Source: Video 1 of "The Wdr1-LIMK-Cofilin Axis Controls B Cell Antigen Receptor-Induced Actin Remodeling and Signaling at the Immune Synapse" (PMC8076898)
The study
The authors deplete or inhibit cofilin, which severs actin filaments, and its regulators Wdr1, LIMK and Cotl1 in mouse B cells, and test what this does to actin and to B cell antigen receptor signalling.

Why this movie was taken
It is the control for the siRNA knockdown movies. A20 mouse B-lymphoma cells were co-transfected with F-tractin-GFP, which binds dynamically to F-actin (shown in greyscale, brighter where there is more signal), and non-targeting control siRNA. They were added to glass coated with anti-IgG, which engages the antigen receptor. Single panel; TIRF microscopy at 37°C of the cell-coverslip contact site. Images stated as every 1 s for 10 min, though only about half of the file's frames are distinct; printed clock 00:00 to 10:00 (min:s). Scale bar 5 µm.

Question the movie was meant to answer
What do the contact area, the cell edge and the F-actin do over time in a control B cell on anti-IgG?

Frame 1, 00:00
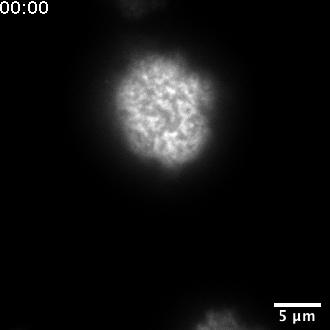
An A20 B cell is meeting a surface that imitates an antigen-bearing cell: immobilised anti-IgG binds and crosslinks its IgG antigen receptors. In B cells generally, the cortical actin network fences in these receptors; receptor signalling then drives severing of the old filaments by cofilin, with Wdr1 assisting disassembly and LIMK restraining cofilin by phosphorylation, while Arp2/3 builds new branched actin that pushes the membrane outward. The cell thereby spreads, engages more antigen, and typically clears actin from the centre into a peripheral ring whose inward flow helps gather receptor microclusters. Non-targeting siRNA should leave this machinery intact, so this cell sets the baseline for the knockdowns.

The cell has already landed, with a rounded, slightly lobed contact about 10 by 12 µm across, but its actin does not yet have the spread-cell layout. F-tractin marks a mottled mesh of short bright patches and strands with dimmer gaps across the whole contact, with neither a bright rim nor a cleared centre. The margin is soft, without a sharp lamellipodium, probably because the edge is still curving up from the glass. The clock's zero therefore need not be first touch. Two neighbours at the field edges are dimmer, through lower reporter expression or weaker contact.

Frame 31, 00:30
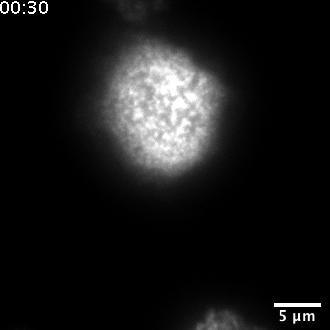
The B cell is spreading over the anti-IgG: its contact grows from about 10 by 12 to 12 by 15 µm, roughly 40% more area in 30 s. The edge advances on most sides at around 2 µm/min, and the indentation between the two lobes on one flank fills in by about 00:20, while a shallower notch persists beside the upper lobe. Receptor-triggered, Arp2/3-driven branching probably pushes this edge. Passive flattening of a round cell onto sticky glass could contribute, and the frames cannot separate the two.

The newly gained margin carries dim, fine-grained F-tractin, consistent with thin new actin or membrane not yet close to the glass. Inside it, the mesh rearranges within seconds, and brighter patches gather mainly in the inner contact, where some last 10 s or more. This could mean more filaments or a cortex pressed closer within the TIRF field. The centre has not begun to clear, so here expansion precedes any peripheral actin ring.

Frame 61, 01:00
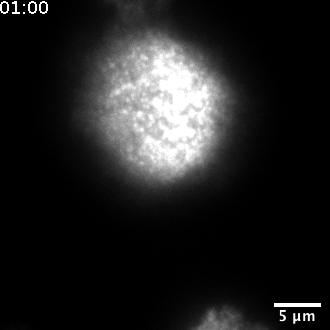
The B cell keeps spreading, but now unevenly. Its contact reaches about 14.5 by 16.5 µm, roughly 35-40% more area, with most of the gain on the flank opposite the notch. That edge advances almost 2 µm in 30 s while the notched side gains only about 0.5 µm beyond closing its notch, which is nearly smooth by about 00:50.

F-actin becomes lopsided too. From about 00:44, F-tractin patches on the slow side enlarge and merge into a dense network, while the fast flank stays dimmer and fine-grained, with small puncta and a short strand by 01:00. Advance therefore does not track the densest actin: the thin, dynamic network at the margin probably does the pushing, and the dense region may be remodelled or still-intact cortex. A tilted cell pressing harder on one side would also brighten it in TIRF, and saturation hides detail there. The bright zone covers much of the centre, so neither clearing nor a peripheral ring has begun.

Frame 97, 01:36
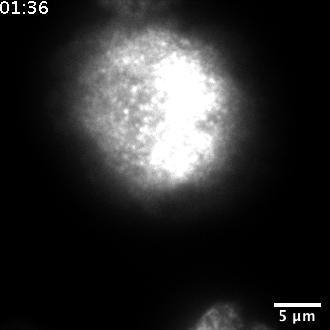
The B cell keeps spreading, its contact growing from about 14.5 by 16.5 to about 17.5 by 18 µm, roughly a third more area in 36 s. The formerly slow flank now advances too: dense F-actin reaches almost to its margin around 01:12-01:18, but by 01:36 a dim, fine-grained fringe 1-2 µm wide lies beyond it. This supports thin, probably Arp2/3-built actin leading the edge while the dense network stays behind.

That network consolidates. Most of its winding gaps close by about 01:18, leaving a nearly continuous off-centre band, although a dim indentation opens on its outer side from about 01:24. Fresh assembly, contractile compaction or closer pressing against the glass could each cause this, and saturation prevents judging the gain. In the other half, the short strand breaks into puncta by about 01:12, consistent with rapid turnover, though cofilin severing itself is not visible. Dense actin still reaches the centre, so the pattern is asymmetric rather than a ring.

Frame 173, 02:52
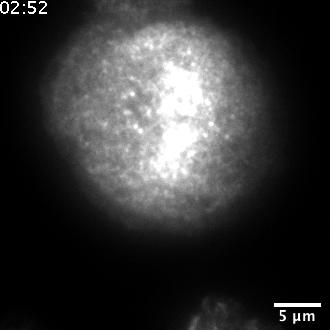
The B cell shifts from holding its dense F-actin to dispersing it while continuing to spread. Its contact grows from about 17.5-18 to about 23 µm across, roughly 60% more area in 76 s (40-75%, depending on where the soft margin is drawn). Most edges gain around 3 µm, but the edge facing the neighbouring cell gains under 1 µm, perhaps because that cell obstructs it. From about 02:14, fine F-tractin features in the outermost micrometre drift inward at about 2 µm/min while the edge still advances, the first measurable retrograde flow, so actin is probably being added at the margin.

The dense band holds until about 02:14, then narrows from about 5.5 to 3 µm, losing somewhat more from its outer than its inner side, and splits into two patches by 02:52. Filament disassembly outpacing assembly fits this, with cofilin and Wdr1 as likely contributors and subunits possibly recycled to the margin. Bleaching does not explain it, because mesh on the other side keeps its signal and the margins brighten; lighter pressing there could contribute.

A few central puncta stay almost in place from about 02:14, so not all actin structures turn over rapidly. Dim pockets surround them, but with dense actin still beside the centre and a dim rim, this is not yet a ring.

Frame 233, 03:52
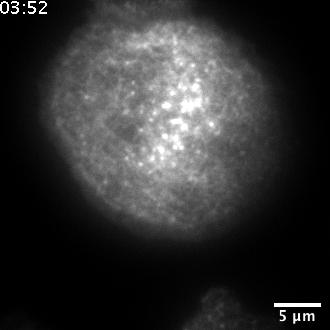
The B cell now mainly dismantles its dense actin, while spreading slows. The contact grows from about 23 to 24-25 µm across, perhaps 10% more area in 60 s. Most gain is about 1 µm on the free flanks, including a shallow concavity, on the flank away from the dense actin, that fills by about 03:42; the edge facing the neighbour stays put. Actin in the outer micrometre still flows inward at nearly 2 µm/min, so filament growth and flow continue behind an edge that advances less and less.

The two dense patches lose F-tractin steadily, becoming perforated by 03:12-03:22, shrinking to separate clusters by 03:32, and leaving mostly scattered puncta by 03:52. Net filament disassembly, probably with cofilin and Wdr1 contributing, fits this piecemeal loss. Bleaching alone does not, because mesh toward the dense-side and far margins keeps its signal; mesh in the opposite half dims by about 14%, so some thinning or lighter contact extends there. Some puncta persist, including one at the outer side of the former band, whereas the earlier central pair fades after about 03:22.

A dim pocket appears beside the centre around 03:12-03:22 and widens to 2-3 µm, possibly the first local clearing. Actin also sharpens slightly along one free edge and in a short arc near the neighbour, but puncta still occupy the centre and no complete ring exists.

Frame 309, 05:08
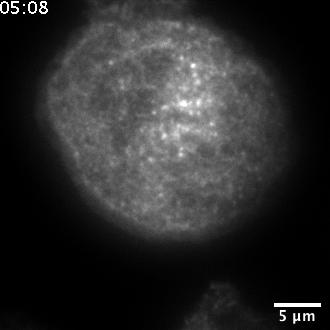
The B cell's spreading approaches a plateau while its actin keeps thinning in the interior. The contact reaches about 25-26 µm across, with most of the 1 µm or so gained on the flank outside the former dense band and on the margin farthest from the neighbour; elsewhere the edge barely moves. Along the flank opposite the former band, where the concavity filled, F-tractin forms a thin, sharper line by about 04:44. Actin outside it still streams inward at about 2 µm/min, so this nearly stationary margin is a turning-over lamellipodium rather than a resting edge.

The scattered clusters fade first at the end farther from the neighbour. Some align into a short bar about 4 µm long by about 04:18, which lasts to about 04:44 and then breaks into a row of puncta. Continued net disassembly, probably cofilin-assisted, fits this patchy loss. The fine mesh also dims, by about a fifth on the side away from the band but only about 5% toward the far margins, so uniform bleaching is at most a small part of it here; lighter contact remains possible.

The dim pocket blurs around 04:30, then a broader dim zone opens from about 04:44, bordered toward the neighbour by a curved actin strand a few µm inside the edge. This could be an early actomyosin arc, though myosin is unlabelled. Clearing remains off-centre, with puncta still near the middle, so no complete ring exists.

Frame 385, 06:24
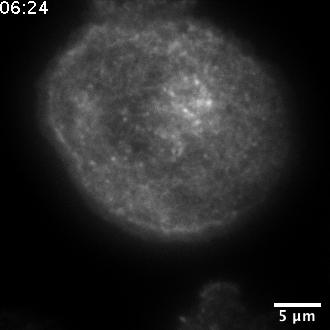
The B cell has reached a plateau in spreading, with its contact holding at about 26 by 23 µm, while F-actin shifts further toward a peripheral layout. The stationary edge is kept by balanced traffic: fine F-tractin features move inward at about 2-3 µm/min across the outer 1.2 µm, slow to under 1 µm/min by 1.5-3 µm inside and show almost no drift 4-6 µm inside. This matches the roughly 2.5 µm/min reported for control A20 cells on anti-IgG (PMC6591008), where Arp2/3 activity sustains it. A thin F-tractin line, on the flank where the concavity filled and from about 05:40 along the margin farthest from the neighbour, lies 1-1.4 µm inside the boundary. It therefore probably marks where flowing actin slows and accumulates at the lamellipodium base.

Inside, scattered puncta are lost while the remaining ones draw into two tighter clusters by 05:32. The smaller fades after about 06:00, and the larger softens into a dim, perforated patch about 5 µm wide. Local contraction followed by net disassembly, probably cofilin-assisted, could explain this, but all regions now dim by 10-25%, so bleaching may account for much of the fading.

The off-centre dim zone broadens, and from 06:00 a hazy actin patch separates it from the nearby edge. The curved strand breaks up by about 05:46, so it was not a lasting arc. Clearing is one-sided, and the ring remains incomplete.

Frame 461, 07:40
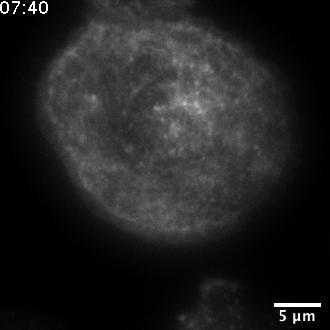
The B cell holds its spread area, with its contact still about 26 by 23 µm, while it remodels the interior. The rim stays in place although actin keeps flowing inward through the outer micrometre at about 2-2.5 µm/min. The thin F-tractin line behind that flow comes and goes and is blurred by 07:40 along much of the flank where the concavity had filled, so actin there is renewed unevenly rather than fixed.

The off-centre dim zone deepens relative to the rest of the cell, mostly between about 07:02 and 07:20, and by 07:40 spans roughly 6 by 12 µm, with a broad hazy actin band between it and the margin. This is the clearest local clearing so far, and uniform bleaching would not produce it. Net disassembly, probably cofilin-assisted, or lifting off the glass could.

The inner cluster stays punctate until about 06:48, so its earlier softening was not simple loss; it then narrows into a streak reaching into the cleared zone. Beside it, a faint curved strand appears around 07:02-07:16 and by 07:40 an arc lies 1-2 µm farther out. If this is one strand, its outward shift opposes the flow at the edge, which fits the lack of clear centripetal drift this deep in the cell. Because dense actin persists near the centre, the ring remains incomplete.

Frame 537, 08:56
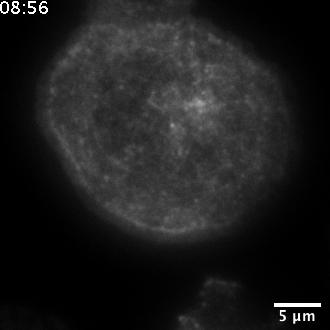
The B cell keeps its spread area, about 26 by 23 µm, while its F-actin moves closer to a rim-and-cleared-interior layout. F-tractin sharpens into a thin line along the flank where the concavity had filled from about 08:00, becoming nearly continuous there and around the margin farthest from the neighbour by 08:44-08:56; a fainter line appears on part of the opposite side. The line strengthens relative to the mesh behind it, so bleaching alone does not explain it. Actin in front of it flows inward at about 2.5-3 µm/min toward a line lying 1-1.4 µm inside the boundary, so the rim is probably fed by new filaments from the edge that slow and collect there.

Inside, a small cluster between the cleared zone and the margin disperses by about 08:04, and the faint arc is gone by 08:32. The inner streak loses its outer part, leaving a bright core about 4 µm wide, though a punctum at its former tip stays almost in place until 08:32 before fading and a faint angled strand lies there by 08:56. Such piecemeal change without inward drift fits local disassembly, probably cofilin-assisted, and reassembly more than transport. The cleared zone does not grow further relative to the rest of the cell. The remaining patch and haze beside it keep clearing one-sided, and the rim is still weak on one flank.

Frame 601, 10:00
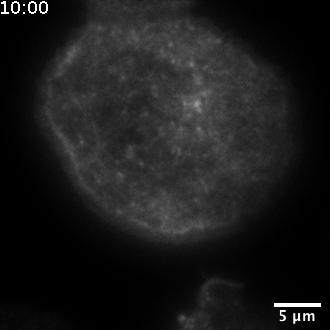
The control B cell ends the movie as a spread, stable contact, still about 26 by 23 µm, with its one-sided actin layout maintained. The inner patch first looks broader and speckled toward the cleared zone at about 09:08-09:32, then thins on that side, leaving a core about 2-3 µm wide. The dim zone, roughly 8 by 10 µm, now reaches toward the middle but has not grown overall. Local turnover, with cofilin-assisted disassembly a likely part, fits the reshaping; the overall fading is similar across the cell, so bleaching probably explains much of it. Single puncta still appear inside the dim zone and vanish within tens of seconds, so local assembly, or brief membrane approach to the glass, continues there.

At the edge, F-actin keeps streaming inward at about 2.5-3 µm/min through the outer micrometre, although the boundary hardly moves. F-tractin thickens along a short stretch of margin near the neighbour from about 09:15-09:20 and persists, while the line on the flank where the concavity had filled stays sharp but develops a slight inward bend. Actin is thus still being rebuilt at a nearly stationary margin. The opposite flank also shows inward flow but remains hazy, and the inner patch survives, so within ten minutes this cell forms a partial, one-sided rim with off-centre clearing, not a complete ring.

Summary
Immobilised anti-IgG crosslinks the B cell's antigen receptors. In other work, their signalling drives Arp2/3-dependent actin growth at the edge, while cofilin with Wdr1 removes older filaments. Here the A20 cell lands with a mottled actin mesh across a contact of about 10 by 12 µm (00:00). It spreads quickly behind a dim, fine-grained margin, with most of the area gained by 03:52, and then holds about 26 by 23 µm from 06:24, five to six times the starting area. The stationary edge is not at rest: F-actin flows inward at about 2 µm/min from 02:14 and 2-3 µm/min later across the outer micrometre, then slows, close to the 2.5 µm/min reported for such cells (PMC6591008).

Interior F-actin follows a different course. From about 00:44 it builds into a dense, off-centre band (01:36), which thins and splits after 02:14 and breaks into puncta by 03:52. An off-centre zone then clears, mostly between 07:02 and 07:20, and persists to 10:00, while a thin actin line sharpens 1-1.4 µm inside part of the edge. The early one-sided losses suggest net disassembly, probably cofilin-assisted, but neither severing nor receptors are visible. From about 05:08 much of the dimming is cell-wide and may be bleaching.

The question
In this control cell, the contact area rises steeply and then plateaus (00:00, 01:36, 03:52, then 07:40 and 10:00). The edge advances unevenly, slows after about four minutes and stays nearly stationary while retrograde flow continues behind it. F-actin passes from a contact-wide mesh through a dense band to scattered puncta, ending as a partial rim with off-centre clearing.

The movie answers clearly for area, edge behaviour and peripheral flow, but only partly for actin organisation: no complete ring forms and saturation hides the band's true peak. The study's DMSO-treated control cell also ends with a one-sided actin rim and central puncta. Without a matched knockdown beside it, one cell cannot show what cofilin or its regulators contribute.

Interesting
First, the early dense band lies on one side, and clearing later opens mainly toward the other. Early actin asymmetry may set where the contact clears, or a tilted cell may have mimicked it. Confidence is low to moderate; imaging F-tractin with a membrane marker at unsaturated exposure, in many cells, would test it.

Second, a small inner patch stays within about 1 µm of the same place at 04:00, 07:40 and 10:00, while surrounding actin is lost and edge actin flows. It could be an anchored, continually rebuilt focus; in other B cells, Arp2/3-built foci help internalise antigen (PMC6917489). I am fairly sure of its position but not its identity; two-colour TIRF with labelled receptor or clathrin, photobleaching recovery and Arp2/3 inhibition could identify it.

Third, the edge facing the nearby cell gains little after 01:36 while other flanks advance several micrometres. That cell may block spreading, or the spreading cell may be intrinsically polarised. Confidence is moderate; comparing isolated and touching cells would separate these.

